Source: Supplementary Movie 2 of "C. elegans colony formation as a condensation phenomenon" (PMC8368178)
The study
The authors put washed C. elegans, adults or dauer larvae, on agarose without added bacteria at different numbers of worms per area, film them, and ask how the worms move and distribute themselves and whether a simple rate model describes this.

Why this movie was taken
It is the low-density condition for adults, paired with another movie at 0.18 worms/mm². Adult N2 Bristol (wild-type lab strain) worms were grown in liquid culture, washed in M9 buffer, put on a 2% agarose plate in a 60 mm dish and gently spread with a sponge. The starting density is given as 0.01 worms/mm² in the movie description but 0.02 in the main text. Single grayscale view with no fluorescent marker; by the methods, dishes were imaged on a flatbed scanner at 1200 dpi. The paper does not identify the pale patches and small specks on the plate. Printed clock in min:s, 00:00 to 24:00; 33 frames, so about 45 s apart if evenly spaced. Scale bar 2 mm.

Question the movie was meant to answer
How do adult worms at this density move and distribute themselves on the plate over time?

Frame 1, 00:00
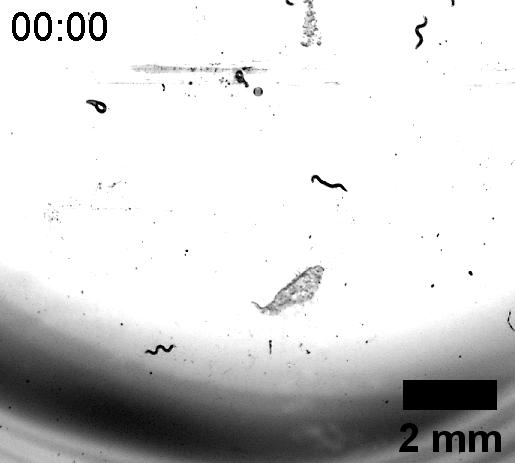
The system is a sparse population of adult C. elegans crawling on bare agarose, where any gathering must come from how individuals move and respond to each other or their surroundings. Each worm lies on its side, and motor neurons alternately contract dorsal and ventral body-wall muscles, sending bends along the body that push against the wet surface. From other work, worms removed from food first search locally, with frequent reversals and deep omega turns, then make longer runs. Neighbours could influence one another by touch, secreted chemicals or local oxygen and carbon dioxide, and N2 carries the npr-1 allele linked to solitary feeding on bacteria. The experiment asks whether encounters at this density are enough to hold worms together.

At the start the adults are dispersed: about five whole bodies, each nearly 1 mm long, lie mostly several body lengths apart, with others cut off at the field edges. That is more than the nominal density predicts for this area, so spreading was probably uneven. Three hold sinusoidal crawling postures, including one near the dish margin. Two are looped, one beside a surface streak, which fits a deep turn, but a single frame cannot show movement. No worms are clustered.

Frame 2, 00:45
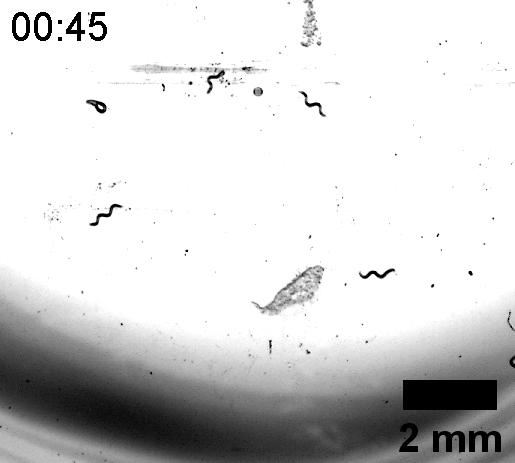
The motile adults are travelling, not settling: each open-field worm has been replaced by a sinusoidal worm elsewhere, probably the same animals relocated. If so, the nearest pairings give net shifts of about 2-3 mm, at least 0.04-0.07 mm/s, a minimum because reversals or curved paths between frames go unseen. Identities stay uncertain, since worms also cross the field edges: two at the top have left and another has appeared at the right. The adult near the dish margin is gone from there, so the edge did not hold it.

The worm beside the streak has uncurled and shifted about half a millimetre, which supports a turn or local searching there. The other looped worm keeps exactly the same posture and place, so my suggestion that it was turning looks wrong; it is probably inactive, injured or dead. No crawling worm has joined it, and no cluster forms, as expected if encounters are rare at this density.

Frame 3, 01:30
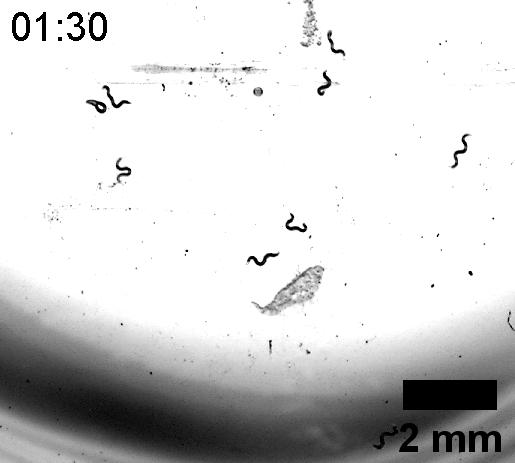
The adults are still exploring, and the population here is open: about eight motile worms are now wholly in view, against four before, so new animals must have crawled in from the surrounding plate. Their speeds need not have risen. Every new position can be reached from an earlier worm or from the nearest field edge within about 2.7 mm in 45 s, or 0.06 mm/s net, in line with the earlier minimum.

The worm at the streak has left, so that material did not hold it. Several worms now carry deep, tightly folded bends rather than even waves, which fits reorientation during the local search seen in other work after food removal, though one posture cannot prove a turn.

A motile adult now lies against or beside the inactive looped worm, and two other pairs are about one body length apart. Head contact would excite touch-sensing neurons, which often trigger reversals, while worm-derived chemicals could prolong a stay. These meetings may equally be chance, and whether the neighbours separate will help tell. No larger group has formed.

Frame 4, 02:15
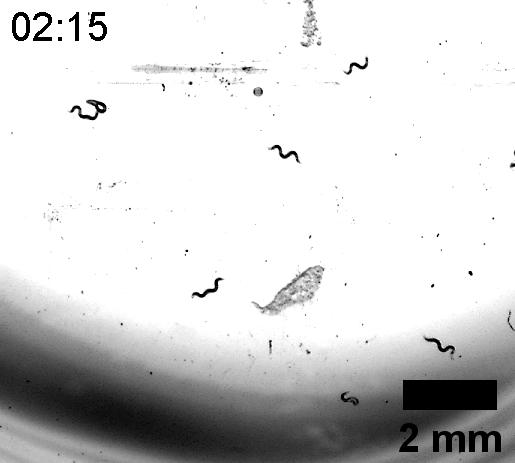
The adults disperse again rather than building groups, so the two near-pairs seen earlier look like passing encounters. Neither pair remains. The worms near the large pale patch are no longer neighbours, and one has probably crawled about 1.4 mm away. Only one worm remains in the former upper-pair area. Six motile adults are now wholly in view, down from eight, with another cut off at the field edge, consistent with continued exchange with the surrounding plate.

The inactive looped worm keeps its place and still has a motile adult against it, now on its opposite side. This could be the same animal crawling around or over it, held by touch or body-derived chemicals, or another arriving after the first left; the 45 s gap cannot separate these.

Most free adults carry even travelling waves, suggesting crawling more than turning. One near the dish margin is tightly bent, probably reorienting.

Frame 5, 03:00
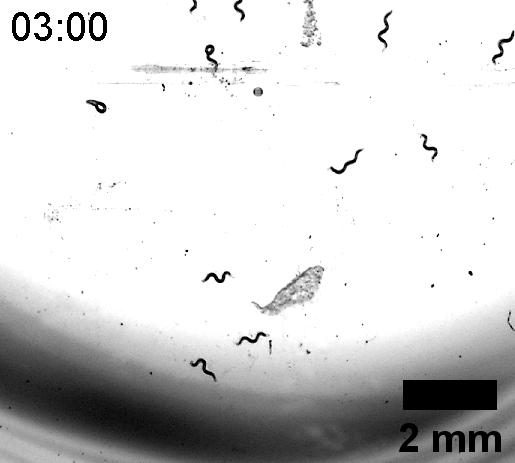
The motile adults keep mixing, and contact with another body does not hold them for long: the inactive looped worm is alone again, its motile neighbour having left. Any touch or chemical attraction there was therefore too weak, or too brief, to start a group, and chance contact remains the simpler explanation. The looped worm still has not changed posture.

About eight motile adults are now wholly in view, with two more cut off at the field edge, so the rise reflects continued exchange with the surrounding plate. One adult at the streak has curled one end into a tight loop, consistent with an omega turn, while most others carry crawling waves.

Three adults lie loosely near the dish margin and pale patch, over a millimetre apart and not touching. One is only about 0.3 mm from a worm's earlier position; if it is the same animal, it probably paused or reversed. This is proximity, not yet aggregation.

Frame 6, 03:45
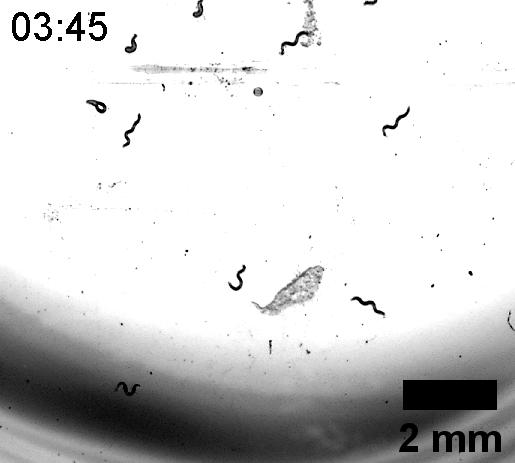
The adults near the dish margin have scattered, so their proximity was not the beginning of a group. If the nearest worms are the same animals, two crawled roughly 1.7 and 2.6 mm in opposite directions, one farther into the margin zone, while the third shifted only about 0.4 mm. The three are now nearly 3 mm or more apart. The third has swung its body axis by nearly a right angle and bent one end into a hook, which suggests local reorientation beside the pale patch; whether the patch influences it is unknown.

Seven motile adults are wholly in view, with others at the upper field edge, so exchange with the surrounding plate continues. Two adults near the upper edge are folded compactly, consistent with deep turns, whereas most others carry crawling waves. This mixture of turns and runs would redistribute individuals without any need for repulsion.

Another crawler lies within a body length of the unchanged looped worm, but without contact. Chance passage remains sufficient to explain it.

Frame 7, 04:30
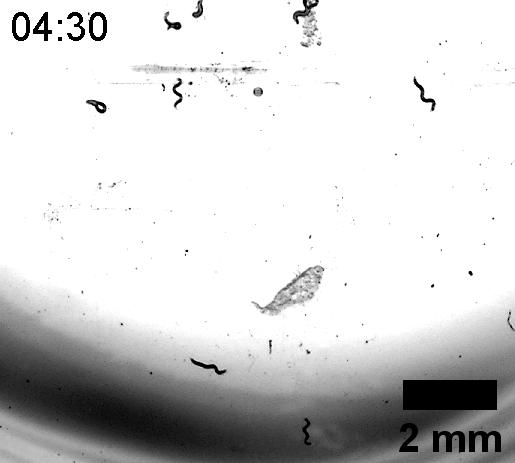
The adults keep redistributing by crawling, and neither the large pale patch nor the inactive looped worm has gathered a group. Both worms that flanked the patch have left it, while two crawlers now lie in the dish-margin zone, over 2 mm apart. Nearest pairings suggest shifts of about 2-3 mm for these animals, but only about 1 mm for several others. The worm on the right has swung its axis by nearly a right angle, so turning probably cost it net distance.

One adult cut off by the upper edge has barely changed place or posture, so my earlier reading of its fold as a deep turn is doubtful; it may be pausing or inactive. Another adult, strongly bent, now lies within a body length of it.

At the upper streak, two adults have probably met. Although the field edge cuts it, the branched outline already shows more body than any single adult so far, and part of it looks like two bodies side by side. Even so, a pair is only an encounter unless it persists.

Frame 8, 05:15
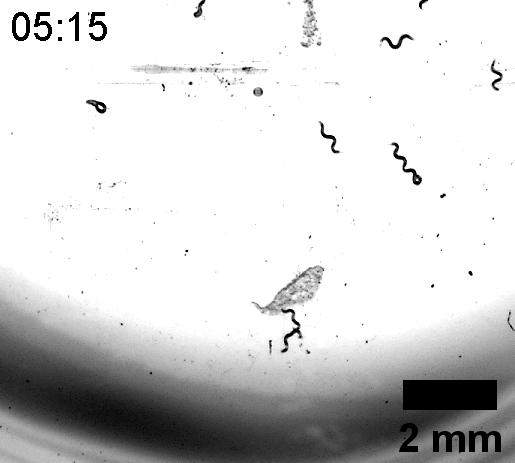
Two separate pairs of adults are now in contact at once, so encounters are not rare among this many roamers. One pair crosses at the rim of the large pale patch. These are probably the two last seen crawling in the dish-margin zone, which would mean net moves of about 2 mm each to the same spot. The other pair lies in the open field: its continuous outline is about 1.65 mm long with nearly twice the area of one adult, too much for a single worm. One partner has closed an end into a tight loop, which could be a turn begun at the touch. Because the second pair lies on bare agarose, shared attraction to the patch is not needed for worms to meet; chance crossing explains both, and persistence is the test.

The probable pair at the upper streak is gone, so it did not persist. The strongly bent adult has also left its neighbour at the upper edge, and that neighbour has barely moved, supporting inactivity.

Counting both pairs, seven motile adults are wholly in view. A new two-lobed speck, roughly 0.1 mm long, lies about half a millimetre beyond the open-field pair; it could be a pair of laid eggs or moved debris.

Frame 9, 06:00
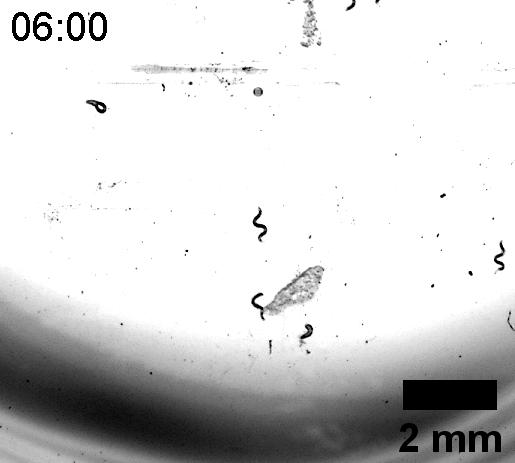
Both contacts have come apart within one sampling interval, so they were passing encounters rather than the start of groups. At the pale patch two adults are still nearby but about 1.2 mm apart. If they are the same pair, one crawled roughly 0.8 mm to the patch's narrow tip, while the other stayed within about 0.3 mm of the crossing and is now folded compactly. That fits a reversal or deep turn, perhaps triggered by touch. Their short net moves leave some lingering near the patch possible.

The open-field pair has left its meeting site altogether. Only two adults now lie in the open field, millimetres away and far from each other; the possible pairings imply net shifts of about 2.4-3.8 mm, up to 0.08 mm/s, but do not show which animals they were. Only four motile adults are wholly in view, down from seven, consistent with continued exchange across the field edges. The upper-edge adult I called inactive has left its place, so it was probably only pausing.

The two-lobed speck persists where no mark lay before 05:15, so it was laid or carried in about then. No other new deposit remains where the open-field pair lay.

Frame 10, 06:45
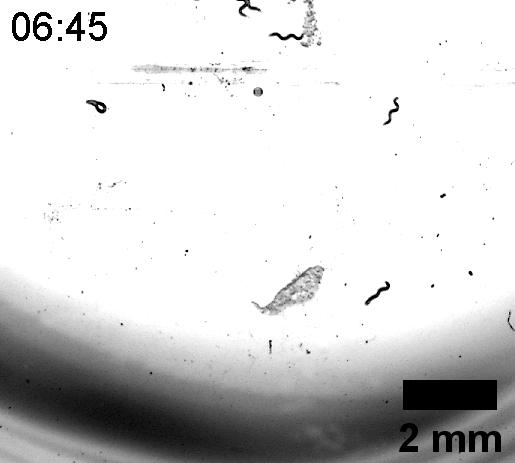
The adults keep dispersing, and neither the earlier encounter nor the pale patch has held them: both worms that remained near the patch have left their places. One crawler now lies over a millimetre beyond the patch's broad end. If it is the worm that was folded nearby, it moved about 1.7 mm after reorienting, but animals from the tip or the right side could also have reached it. This weakens my suggestion of lingering near the patch.

A new meeting has formed at the upper field edge, where the branched outline has too many free ends for one worm, so probably two adults are touching or crossing. Another crawls about a millimetre away with one end at the streak. Chance crossing suffices unless they stay together.

Only three motile adults are wholly in view, all in shallow to moderate waves that suggest runs more than turns. The looped worm and the two-lobed speck are unchanged.

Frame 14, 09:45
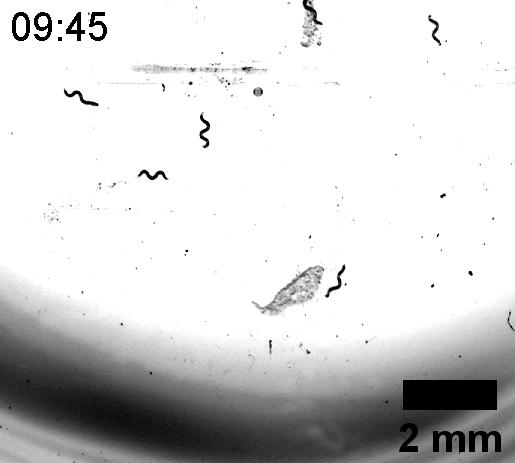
The adult I had called inactive and possibly dead is alive: after keeping its loop through 08:15, it lies uncoiled at the same site by 09:00. It then shifts only about 0.2 mm by 09:45, so motor activity has returned but crawling remains weak. No neighbour touches it in the sampled frames, so spontaneous arousal from quiescence or recovery from spreading injury is plausible, though a brief unseen contact is possible.

Beside the patch's broad end, the nearest crawler moves in about 0.9 mm by 07:30, then stays for over two minutes with small posture changes. This revives possible patch-associated dwelling, although spontaneous pausing would look the same.

Other adults keep running. The upper-edge meeting dissolves by 07:30, the open field nearly empties by 08:15, and two crawlers reach mid-field by 09:45; at least one covered roughly 3 mm in 45 s. Active and nearly stationary worms therefore coexist, without clustering.

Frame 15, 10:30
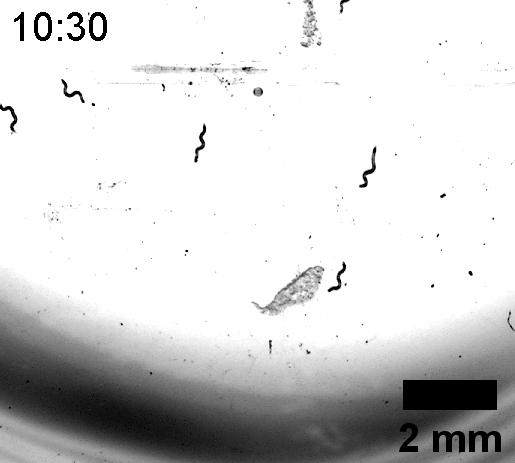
Roaming and near-stationary adults still coexist without grouping. The recently aroused adult remains at its old site, moving only about 0.2 mm while reshaping its bends, so its muscles are active but propulsion stays inefficient or it alternates forward and backward movement. A dark speck, under 0.1 mm, now lies where one end of its body had been. It could be an egg or debris the body was hiding; no laying was seen.

The adult beside the patch has now stayed about three minutes, shifting roughly 0.1 mm and bending one end. With no neighbour touching it, this looks like individual dwelling, but one worm cannot show that the patch causes it.

Elsewhere, an unusually large adult, about 1.1 mm long, appears in the open right half, and another worm reaches the left field edge. The large one is too big to be the small adult seen at the upper right 45 s earlier, so it probably entered from beyond the field or from the upper edge, a run of about 3 mm or more, at least 0.06 mm/s net. The left-edge worm, if it came from mid-field, ran about 3.3 mm. A mid-field adult lies only 0.3 mm from an earlier position, so it may have paused or reversed, or been replaced.

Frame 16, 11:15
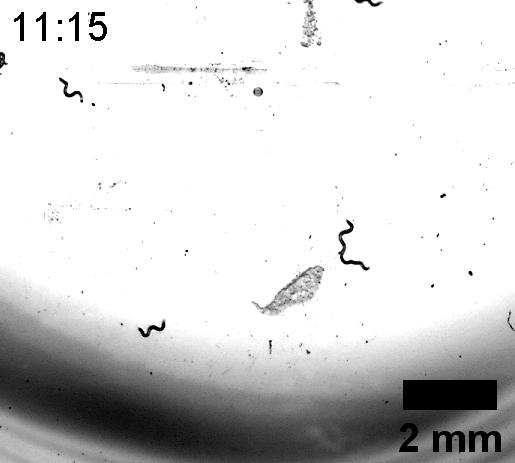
Two motile adults have now met beside the patch's broad end: the continuous outline is about 1.7-1.8 mm long, too long for one worm of roughly 1 mm, and a small side projection marks a probable overlap of their ends. They are most likely the near-stationary adult, displaced about 0.5 mm, and the large crawler from the open right half, which would have come about 1.6 mm. The dweller's departure may be a response to touch, or it may have resumed crawling first; the order falls between frames. Earlier contacts dissolved, so this is an encounter unless it lasts.

The aroused adult has hardly moved or changed posture, so its activity looks intermittent or weak rather than steadily recovering.

The mid-field adult has gone, and one now lies folded at the dish-margin zone; if the same animal, it ran about 4 mm, 0.09 mm/s net. A compactly bent worm at the left field edge may be reorienting, and another is cut off by the upper edge. The field is otherwise empty, with no larger group.

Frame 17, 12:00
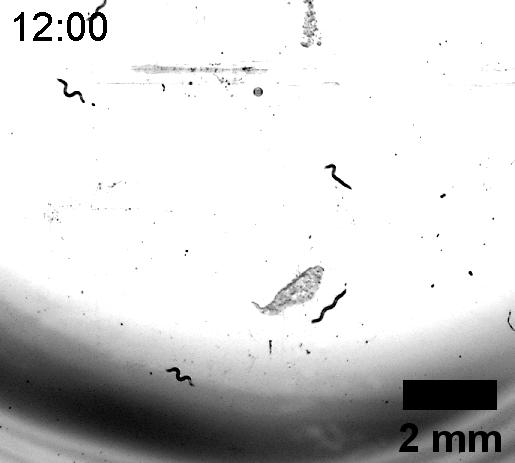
The adults' meeting beside the pale patch has ended within one sampling interval, so contact again failed to hold two worms together. Two separate adults now flank the meeting site, which confirms that the overlong outline was a pair. They have moved about 1.3-1.5 mm in roughly opposite directions and lie nearly 3 mm apart.

Body size suggests which is which. The adult now about 0.4 mm from the patch is the larger, matching the big crawler that came in from the open field, while the one now out in the open matches the smaller former dweller. Each therefore probably ended up on the side the other came from, as expected if they crawled past one another rather than recoiling from touch. The former dweller has a hooked end on an otherwise straight body and is probably reorienting; the large adult carries shallow bends. The dweller did not return to its resting place, so dwelling there was temporary.

The aroused adult has still barely moved, adjusting only its ends. The margin worm has probably crawled about 1.2 mm deeper into the margin zone. The left-edge animal has gone and another appears at the upper edge, so dispersal and exchange continue.

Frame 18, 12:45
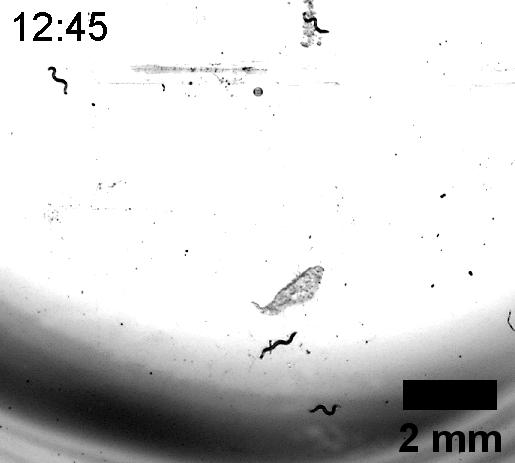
The two adults from the recent meeting keep separating, so that contact left no visible tendency to rejoin. The large worm beside the patch has most likely crawled about 1.4 mm toward the dish margin, keeping its shallow bends and thick outline; the cross-piece on its body is a mark already on the plate, not a second worm. Its hooked former partner has left mid-field, and if it is the adult now across the upper streak, it ran about 3.3 mm, 0.07 mm/s net. The adult at the upper edge is also gone and could have come to the streak instead.

The margin worm probably travelled about 3.2 mm within the margin zone. The matching large body of the former patch worm makes an exchange of identities between these two unlikely.

The recently aroused adult has shifted about 0.35 mm and swung its body axis, its clearest displacement so far. Its propulsion is probably improving, though still weak. All four adults wholly in view are alone, with no new contact.

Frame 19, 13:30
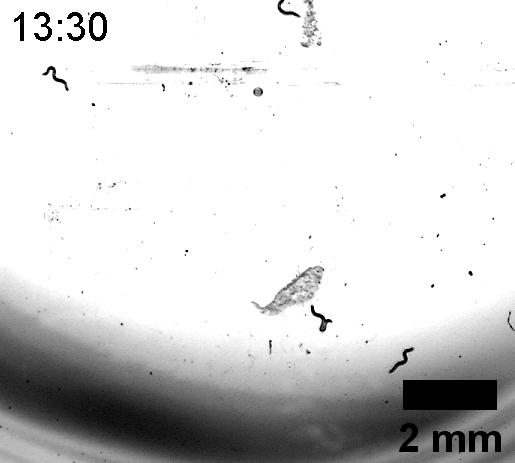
The adults stay solitary, and one has folded without any neighbour touching it. Beside the pale patch an adult has bent an end back on itself in a tight hairpin; this could be a deep turn, or the worm could have stopped in a folded posture, and one frame cannot separate these. The outline looks branched, but its traced length of about 0.9-1 mm and its area fit one worm. It is probably the large adult last seen just below the patch, which would have moved only about 1 mm net, its shortest shift since the meeting. Its return to within about 0.1 mm of the patch could reflect attraction or chance.

The margin worm has probably crawled about 2 mm out toward the shallower margin zone. At the upper streak, the adult has shifted about 0.7 mm and curved strongly, so it is probably turning.

The recently aroused adult has reshaped one end but moved only about 0.1 mm, so I was too quick to suggest improving propulsion; its activity remains intermittent.

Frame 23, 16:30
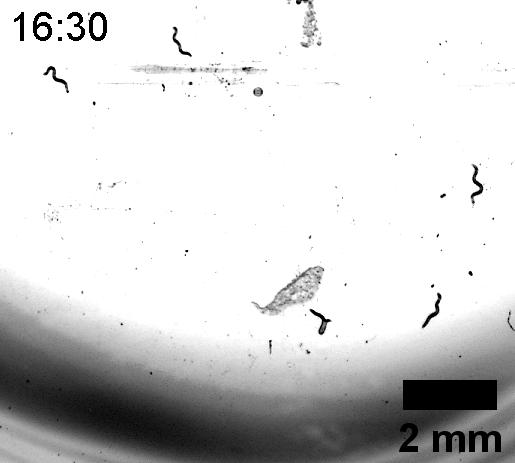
The population now looks split into two behavioural states: some adults have stopped while others keep roaming. The adult beside the pale patch has held its hairpin for three minutes, only straightening its free end slightly. An omega turn lasts seconds, so this fold is not an active turn; the worm is resting or impaired. The margin worm crawled about 1.2 mm out of the margin zone by 14:15, then stopped, adjusting only slightly since. The recently aroused adult has also barely moved.

These three lie millimetres apart, so neither contact nor a shared patch explains their stopping. Individual quiescence, fatigue or injury could, and I cannot separate these here.

Meanwhile the roamers pass through in sampled glimpses. Joining successive sightings into single tracks would need runs of 3.5-4.7 mm in 45 s, near 0.1 mm/s, but each position lies only about 1-2 mm from a field edge, so new animals entering explain them as well. Two crawlers with even waves are in the open field at 16:30. No moving adult has joined a stationary one, so stopping has not seeded a cluster.

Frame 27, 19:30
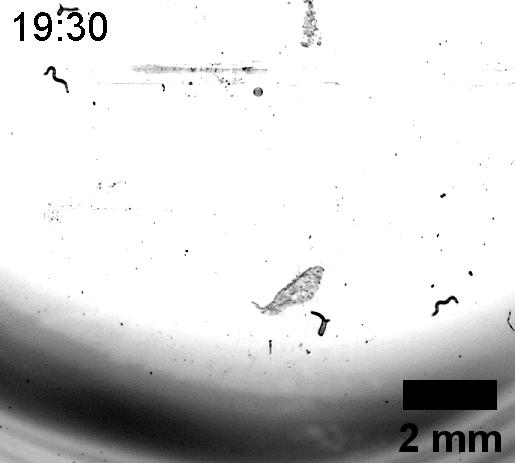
Stopping is reversible in at least one adult. The worm just outside the dish margin held its place and posture from about 14:15 until 18:45, then by 19:30 had rebuilt its body wave, swung its axis and shifted its midpoint about 0.2 mm. This fits arousal from quiescence better than lasting damage, assuming it was not replaced by another animal. A roamer had passed within about 0.4 mm at 18:00 and was gone 45 s later with the resting worm unchanged, so contact or nearby chemicals did not obviously rouse it at once; a spontaneous switch is simplest.

The hairpin worm stays beside the patch, slightly bending only its free end, while the upper-left adult shows no visible change, so its earlier arousal has lapsed.

Roamers still pass through: one moved about 1.3 mm between 17:15 and 18:00, while strongly bent. By 19:30 only one other adult remains, at the upper edge. No group has formed.

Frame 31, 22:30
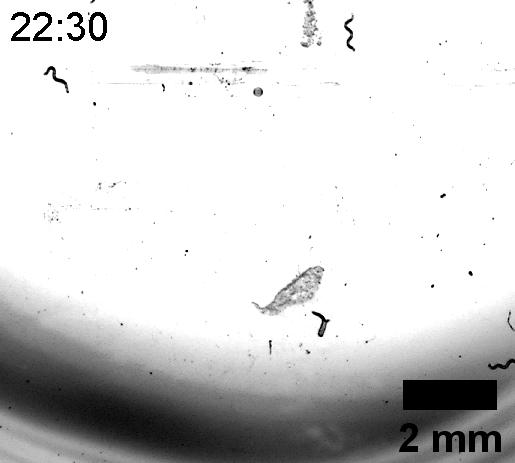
The roused margin worm is now crawling in earnest, which strengthens the reading of its long stop as reversible quiescence rather than damage. It moved about 1.3 mm deeper into the margin zone by 20:15, then probably 2.3 mm along it by 21:00, and had left view by 21:45. A worm cut off by the right edge at 22:30 is within a few tenths of a millimetre of its last place, so it may have returned after a turn or reversal, or be another animal.

A roamer shows what brief reorientation looks like: after a likely 2.5 mm run it was tightly coiled at 21:00, then extended and about 0.7 mm away at 21:45, and gone by 22:30. The coil fits a deep turn, unlike the hairpin worm's lasting fold.

Another adult barely moved between 21:00 and 21:45; if it is now beside the upper streak, it then ran about 3.4 mm. The hairpin and upper-left adults remain still, alone, and no group has formed.

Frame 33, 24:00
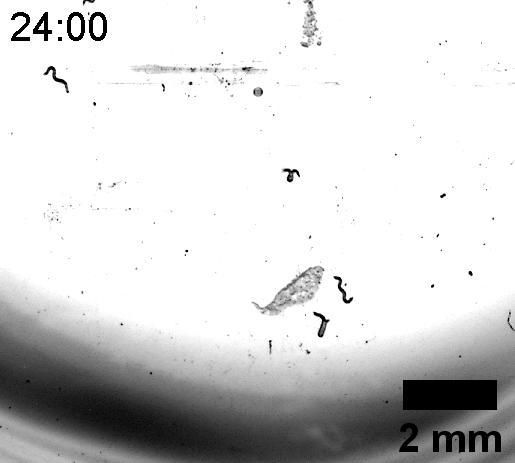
The adults end as they began, dispersed and behaving individually. Roamers still move quickly: by 23:15 two crawlers had entered the open field, where the likeliest match for the streak worm implies a run of about 2.8 mm. A third, plausibly the margin worm after about 3.7 mm (0.08 mm/s net), had reached the pale patch. By 24:00 both open-field crawlers had left their places, and one adult, probably one of them, is looped on itself nearby, consistent with a deep turn.

The patch arrival stayed put between 23:15 and 24:00 but rebuilt its bends and hooked one end, so it is active: pausing, reversing or locally searching. It lies about 0.6 mm from the hairpin adult, without contact. Shared attraction to the patch is possible, but earlier stays there ended.

The hairpin and upper-left adults remain essentially still. Over 24 minutes, contacts resolved in sampled frames within about 90 s and no cluster formed, consistent with encounters too rare and brief to build groups here, although worms crossing the edges leave the rest of the dish unknown.

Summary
Adult worms push against wet agarose with body bends driven by alternating dorsal and ventral muscle contraction. Runs, turns and pauses set where each animal goes, and meetings depend on how often paths cross. At 00:00 about five whole adults lay dispersed. From 00:45 to 06:00 most roamed, probably at 0.04-0.1 mm/s net, and exchange across the field edges raised the count to about eight at 01:30 and 03:00. Motile pairs met, or probably met, at 04:30, at 05:15 (two pairs at once), at 06:45 and at 11:15, and each had come apart by the next sampled frame; a visitor at the still, looped adult (01:30-02:15) was gone by 03:00. After 11:15, body size suggests the two worms crawled past each other. Later, fewer roamers were in view and long stops stood out. The looped adult, still from 00:00, had uncoiled by 09:00, moved weakly, then lapsed. Another rested from about 14:15 to 18:45 and then crawled away. A third stayed folded beside the pale patch from 13:30 to the end. At 24:00 four whole adults remained, none touching.

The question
At this density adults move mainly as individuals and stay dispersed: they roam, reorient and sometimes stop, and no group forms in 24 minutes. The 00:00, 03:45, 12:45 and 24:00 frames show the dispersal, while 05:15-06:00 and 11:15-12:00 show meetings that failed to hold. Adults do meet here, but the meetings do not last. In the paired movie at 0.18 worms/mm², adults gather into dense round clumps within the same 24 minutes, which fits a need for more neighbours, though one plate at each density cannot show that density alone is the cause. The answer is clear for this field but partial for the plate. The view covers about 1 cm², worms cross its edges, and clusters elsewhere would be missed. Five to eight worms also means a local density above the nominal 0.01-0.02/mm². Sampling every 45 s hides brief contacts and worm identities.

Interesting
Some adults stopped for minutes and later moved again (looped adult by 09:00; margin adult, 19:30). This could be quiescence, perhaps after swimming and handling, or recovery from injury. I am confident that they stopped and moderately confident that it was reversible. Continuous tracking, gentle touch and sleep mutants would help separate these. If this is stress-induced sleep, *ceh-17* mutants, impaired in the ALA neuron, are a better test than *aptf-1* mutants, which in other work kept largely normal body quiescence and mainly moved their heads [PMC7252393].

Adults repeatedly visited or rested near the pale patch (05:15, 07:30-10:30, 13:30 onward, 23:15). Its texture, moisture or chemistry, possibly residual food, might slow them. My confidence is low: few worms were involved, one may be impaired, and others stopped elsewhere. Dwell times at placed patches of different material, compared with bare agarose, would test this.

Two small specks came to light near worms and persisted to 24:00: a two-lobed one that first appears at 05:15 on previously clear agarose, and one uncovered by 10:30 where the looped adult had lain. They could be eggs, although hermaphrodites tend to retain eggs without food [PMC12002139], or debris carried in or hidden by the bodies. My confidence is low; higher magnification and checking for hatching would decide.

